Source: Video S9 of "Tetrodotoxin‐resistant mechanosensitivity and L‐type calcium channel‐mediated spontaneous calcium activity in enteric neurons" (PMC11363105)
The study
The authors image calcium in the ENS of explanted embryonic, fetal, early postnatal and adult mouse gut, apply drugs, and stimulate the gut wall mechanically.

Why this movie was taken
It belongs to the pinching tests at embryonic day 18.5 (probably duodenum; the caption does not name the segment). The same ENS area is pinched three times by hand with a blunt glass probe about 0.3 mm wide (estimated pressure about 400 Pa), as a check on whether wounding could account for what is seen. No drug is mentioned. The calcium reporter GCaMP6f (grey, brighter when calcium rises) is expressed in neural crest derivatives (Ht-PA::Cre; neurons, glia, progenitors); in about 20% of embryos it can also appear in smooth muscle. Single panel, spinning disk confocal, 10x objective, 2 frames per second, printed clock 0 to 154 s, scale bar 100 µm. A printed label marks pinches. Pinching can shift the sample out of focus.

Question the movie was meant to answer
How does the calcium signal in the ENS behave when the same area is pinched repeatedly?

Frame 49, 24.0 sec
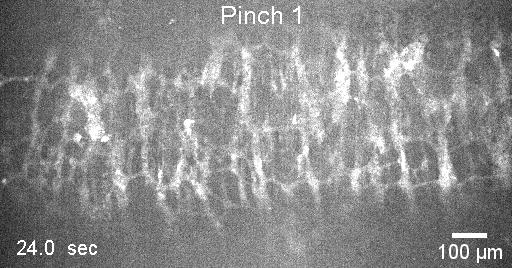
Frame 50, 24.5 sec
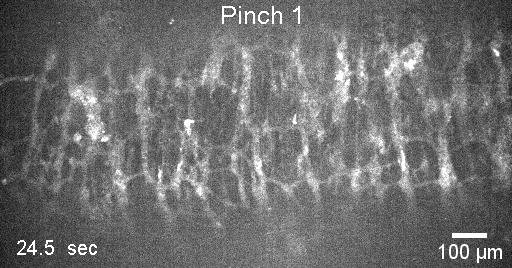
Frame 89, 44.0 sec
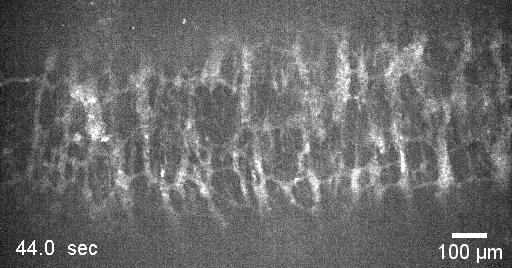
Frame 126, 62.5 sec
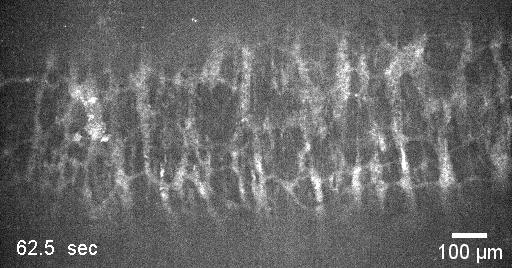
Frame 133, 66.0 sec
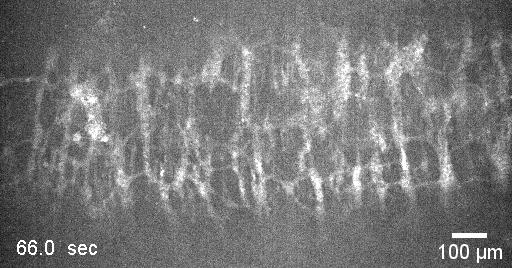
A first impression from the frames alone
One ganglion arm may give a delayed calcium response after successive pinches. Seen: the arm is not distinct at 17.5 s but clearly bright at 22.0 to 26.0 s. It is smaller at 30.5 s and lost by 35.0 s. About 5 s after pinch 2, a compact spot appears at 79.0 s and is gone by 82.5 s. Allowing for the wall shift, it lies within roughly a cell group's width of the same arm. A spot in or near this ganglion is also bright at 88.0 s, right after pinch 3. Inference: a reproducible lag of several seconds suggests second-order activation, such as glia responding to transmitter or ATP, rather than direct stretch. The notes treat late responders as scattered and do not link them across pinches. Known from other work cited in the notes: in adult colon, glial calcium follows neuronal calcium by 2 to 3 s.

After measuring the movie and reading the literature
Late gut-nerve cell flashes follow pinches, without fixed delay
After each of three pinches of one fetal mouse gut, single cells in one nerve cluster flashed seconds later, but no cell did so after all three pinches, the delays varied, and three similar flashes came about half a minute to a minute after the last pinch, so this is not a fixed, repeatable delayed response.

The claim needs one arm of a ganglion to answer each pinch with the same delay. It does not: of four late-firing positions in the arm, none fired late after all three pinches, two did after two, two after one. Tests of cause (cell-type reporters, purinergic block, long baselines) cannot be run on these files.

The plexus shifts by tens of pixels at each pinch and the lamp is switched during recording. After registration and lamp correction the flashes are real: cell-sized, 10-30 times trace noise, with flat control spots. After pinch 1 (15-16 s) the tips of both arms lit promptly; then E began near 19 s, A near 24 s, B at 28.5 s, C at 34.5 s. After pinch 2 (73-74 s) only B answered, at 77.5 s. After pinch 3 (87.5 s) a spot near C was bright at once and E followed at about 92.5 s. So the 79 s spot is not the cells seen at 22-26 s, and the 88 s spot is prompt. Lamp-off coincides with the A/E step at 24.5 s and E's peak near 94 s, so those amplitudes and exact times are uncertain; E is flat at two other lamp-offs.

The arm also flashes at 114.5, 144.5 and 147.5 s, 27-60 s after the last pinch. The post-pinch excess is 6 to 3 for traced arm cells (P = 0.09) and 11 to 3 for the whole ganglion (P about 0.003 by hand, windows chosen afterwards, settling movement possible). A pinch-driven part is therefore likely but mixed with the spontaneous activity that the paper reports at this age. Late responders occur elsewhere in the field too.

In one nicardipine clip, late cell-sized transients outnumber inverted dips 14 to 0; in one TTX clip only 8 to 2, and 2 to 1 at the stricter threshold. These clips are coarse, lack a usable baseline, and GdCl3 was uninterpretable. They support, but do not prove, a delayed drug-resistant phase. Cell type and mechanism are untested.

The source shows the prompt bulk rise (Figure 4; text), not late cells. Delayed glial calcium is known in adult colon (PMC4639702) and after electrical or chemical stimulation (PMC3801083).

Verdict: late flashes confirmed; a common delayed unit not confirmed. Many pinches at one fixed site with long baselines, drugs and cell-specific reporters would decide.

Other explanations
1. Spontaneous E18.5 transients as sole cause in this arm (about 17%). For: similar transients at 114.5, 144.5 and 147.5 s; arm-only excess P = 0.09. Against: ganglion-wide 11:3; late events under nicardipine in another preparation. The lack of arm events in 14 s before pinch 1 is weak evidence: short, and the poorest registration.
2. Reproducible delayed unit, e.g. glia with a fixed lag, as the reader proposed (about 5%). For: E at about 4-5 s after pinches 1 and 3. Against: E silent after pinch 2; B at 13 then 4 s; A and C once; 88 s spot prompt.
3. Focus, drift, lamp or clipping artefact for the whole set (about 5%). For: 38 px shift between states; lamp-off at 24.5 and 93.5 s; E trace sits 10-20 below baseline until about 91.5 s after pinch 3. Against: local peaks 10-30 times trace noise, decay without lamp change, flat neighbouring control ROIs; B at 77.5 s occurs under constant lamp and 0-1 px shift.
4. Remaining few per cent: slow direct mechanosensitive response in those cells; not separable from relay here.

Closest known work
Nearest opened: PMC4639702 (Hennig 2015, passages): adult colon, glial calcium 2-3 s after neurons, patchy over 4.5 s within a ganglion; same staggered activation, but adult and during motor complexes/elongation.
PMC3801083 (Boesmans 2013, passages): delayed, near-Gaussian, purinergic glial responses after electrical or chemical neuronal stimulation; not pinch.
PMC3388088 (2012, passages): mouse myenteric ganglia deformed three times, the proportion of responding neurons reproducible; recordings mostly a few seconds, up to 10 s in some ganglia.
PMC11363105 (source, read in part): same movie, prompt bulk rise.
PMC7428018 and PMC5640625: abstract openings only (compression responses in pig/human neurons; mechanically started astrocyte waves).
Left as new: only that, in one fetal preparation, late single-cell responders change from pinch to pinch, and that staggered late transients are visible in one nicardipine clip.

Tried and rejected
Raw frame comparison: misleading because of lamp steps and clipping. Field detector: many events at segment edges and from settling; its extra ganglion events (e.g. near 23.5, 26, 29.5, 94 and 99.5 s) were not individually traced, so they enter only the 11:3 count. Paired rise/fall detector: rises and falls nearly equal (e.g. TTX 126:116 in one bin), so its drug totals are unusable; one late bin after pinch 3 (22:28) looks like movement. First drug-clip search: most top TTX hits lay on moving debris outside the gut; repeated inside the gut. GdCl3 dropped: null 100.8 against signal 103.4. Late responders elsewhere, such as the right-edge cell (497,53) at 22.5 s and the cell near (184,120), show that late onset is not special to this arm.

